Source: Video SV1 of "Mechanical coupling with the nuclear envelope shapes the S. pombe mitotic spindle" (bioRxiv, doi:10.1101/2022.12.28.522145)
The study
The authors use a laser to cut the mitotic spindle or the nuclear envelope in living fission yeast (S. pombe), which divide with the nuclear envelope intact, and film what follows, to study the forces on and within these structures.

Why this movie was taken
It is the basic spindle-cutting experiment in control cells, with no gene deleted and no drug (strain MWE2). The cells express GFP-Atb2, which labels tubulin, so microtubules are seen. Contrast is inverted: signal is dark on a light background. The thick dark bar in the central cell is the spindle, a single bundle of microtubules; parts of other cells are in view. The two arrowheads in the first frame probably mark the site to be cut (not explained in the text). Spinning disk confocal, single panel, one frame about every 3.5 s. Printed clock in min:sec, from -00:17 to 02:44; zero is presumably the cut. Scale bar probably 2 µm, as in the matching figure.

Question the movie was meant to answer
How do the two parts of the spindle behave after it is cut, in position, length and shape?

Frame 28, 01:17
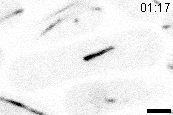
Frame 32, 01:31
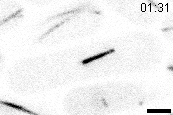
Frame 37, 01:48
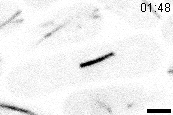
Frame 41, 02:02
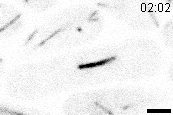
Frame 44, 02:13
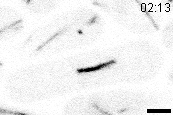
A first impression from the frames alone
Renewed elongation is nearly one-sided: the shorter half's pole moves out while the longer half's pole stays almost still. Seen: from 01:17 to 02:44 the shorter half's pole moves outward along the cell by roughly 0.8 µm (2 µm bar assumed). The other pole moves about 0.1 µm or less, once the sideways drift of neighbours (small) and the shared downward drift are allowed for. During the collapse it was the longer half's pole that moved inward more (very roughly 0.8 against 0.5 µm), so the poles do not retrace their paths. The spindle midpoint shifts toward what looks like the cell's centre. Known: midzone sliding pushes equally on both poles. Inference: unequal resistance at the poles (envelope, chromatin, cytoplasmic attachments) or a separate nuclear-centring force. The notes report only pole-to-pole length.

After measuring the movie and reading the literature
Mended yeast spindle regrows unevenly, not one-sidedly
In the one cell filmed, after a laser-cut yeast spindle rejoins, one of its ends moves out about twice as far as the other; both ends move, and the unevenness amounts to the spindle's midpoint sliding about 0.1-0.2 µm back towards where it sat before the cut.

What cannot be tested comes first: one rejoined spindle was filmed, with no envelope or pole marker, and none of the four other movies shows a rejoined spindle regrowing. The cause is therefore open.

When a fission yeast spindle is cut, its halves collapse together, rejoin and elongate again. The first reader saw this renewed elongation as almost one-sided, about 0.8 µm at one pole and 0.1 µm or less at the other, and proposed unequal resistance or nuclear centring.

Faint cytoplasmic tubulin shows the whole cell, so I fitted its outline in each frame and measured both poles relative to it. Known shifts put into the images were recovered almost exactly. The reader's figures are horizontal displacements in the picture (0.83 and 0.14 µm); the cell itself moved 0.11 µm left. In the cell frame, from frames 26-30 to 49-53, the shorter half's pole moves out 0.57 µm and the other 0.25 µm. Across settings the ranges are 0.42-0.58 and 0.17-0.33 µm, apart from one setting of ten that reverses the order, probably by losing the dim right end. Regrowth in this 1 of 1 cell is thus uneven by about two to one, but not one-sided.

The companion claim of unequal collapse is not confirmed: 0.89 and 0.90 µm.

After the collapse both poles shift right together by about 0.2 µm while the halves rejoin, and during regrowth the midpoint moves back by roughly 0.1-0.2 µm. Measured from minimum separation, the asymmetry reverses: 0.37 against 0.50 µm. The midpoint starts about 1.0 µm off the cell centre and ends 1.0-1.1 µm off, so it returns to its place and does not centre.

Equal sliding plus a small slide of the whole spindle describes this. That the nucleus slides with it is inference. In SV2 the nucleus, measured away from the spindle, shifts by 0.12-0.20 µm with no rejoined spindle, so such shifts look ordinary. Against this reading, the uncut SV3 spindle keeps a steady midpoint, with cerulenin present and about 12 usable frames, and the return here is steady. Unequal resistance is not excluded.

The paper reports pole separation and half lengths. Supplementary Fig. 3C plots this spindle's separation to about 88 s, before most of the regrowth; individual pole motion is not plotted or discussed in the parts examined. The nearest paper opened concerns displaced nuclei in arrested mutants. This is a small, single-cell effect, overstated by drift and by the choice of window, and of low interest.

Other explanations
1. Drift alone. It inflates the reader's ratio (shown: cell moved 0.11 µm left), but both single-tip registrations keep the asymmetry and injected shifts are recovered. As sole cause 5%.
2. Focus, tilt or end-finding. The right end dims in frames 27-47; high thresholds mislocate it by up to 0.7 µm, the ratio falls as threshold rises, and one of ten settings reverses it. As main cause 15%.
3. Unequal resistance at the poles (envelope, chromatin, cytoplasm). Fits frames 26-53; does not predict the symmetric collapse or the earlier joint shift. 20%.
4. Active centring on the cell middle. Against: the midpoint starts 1.0 µm off centre and ends 1.0-1.1 µm off centre. Return to a held off-centre position remains possible. 10%.

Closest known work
Nearest opened: PMC7814194 (passages). Same: the mitotic nucleus of fission yeast can move as a whole within the cell. Differs: actin-driven displacement in arrested mutants, no cutting. Left as new: only that a rejoined spindle, in one cell, shifts and returns by 0.1-0.2 µm.
PMC12871194 (passages): follow-up with ablation and optical trap; calculates pole separation; no per-pole motion in the cell frame in the passages read.
PMC9018073 (passages): anaphase B sliding and growth measured from the spindle centre, poles placed symmetrically in its model; translation not addressed.
PMC8015250 (search result only): microtubule-independent nuclear movement.
Khodjakov 2004 (laser microsurgery in fission yeast) appears in PMC9018073's references; not available, unchecked.

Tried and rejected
Neighbouring cells as drift reference: crude block matching gives opposite horizontal motion (-5.5 and +6 px), with moving microtubules in the boxes. Same matching on the target cell's ends gave smaller downward and different sideways drift (up to +2.5 px at the right end) than the outline fit; rejected because its boxes include neighbours and display text, but it disagrees. Fixed thresholds of 120 and 160 for the right pole: it dims. Nuclear outline from SV1 haze: too faint. First SV3 fit diverged; bounded fit usable to about frame 12. SV4 late tracks contain threshold failures. SV2 whole-haze centroid (-0.25 to +0.07 µm): rejected as contaminated by spindle signal, replaced by rows off the spindle.

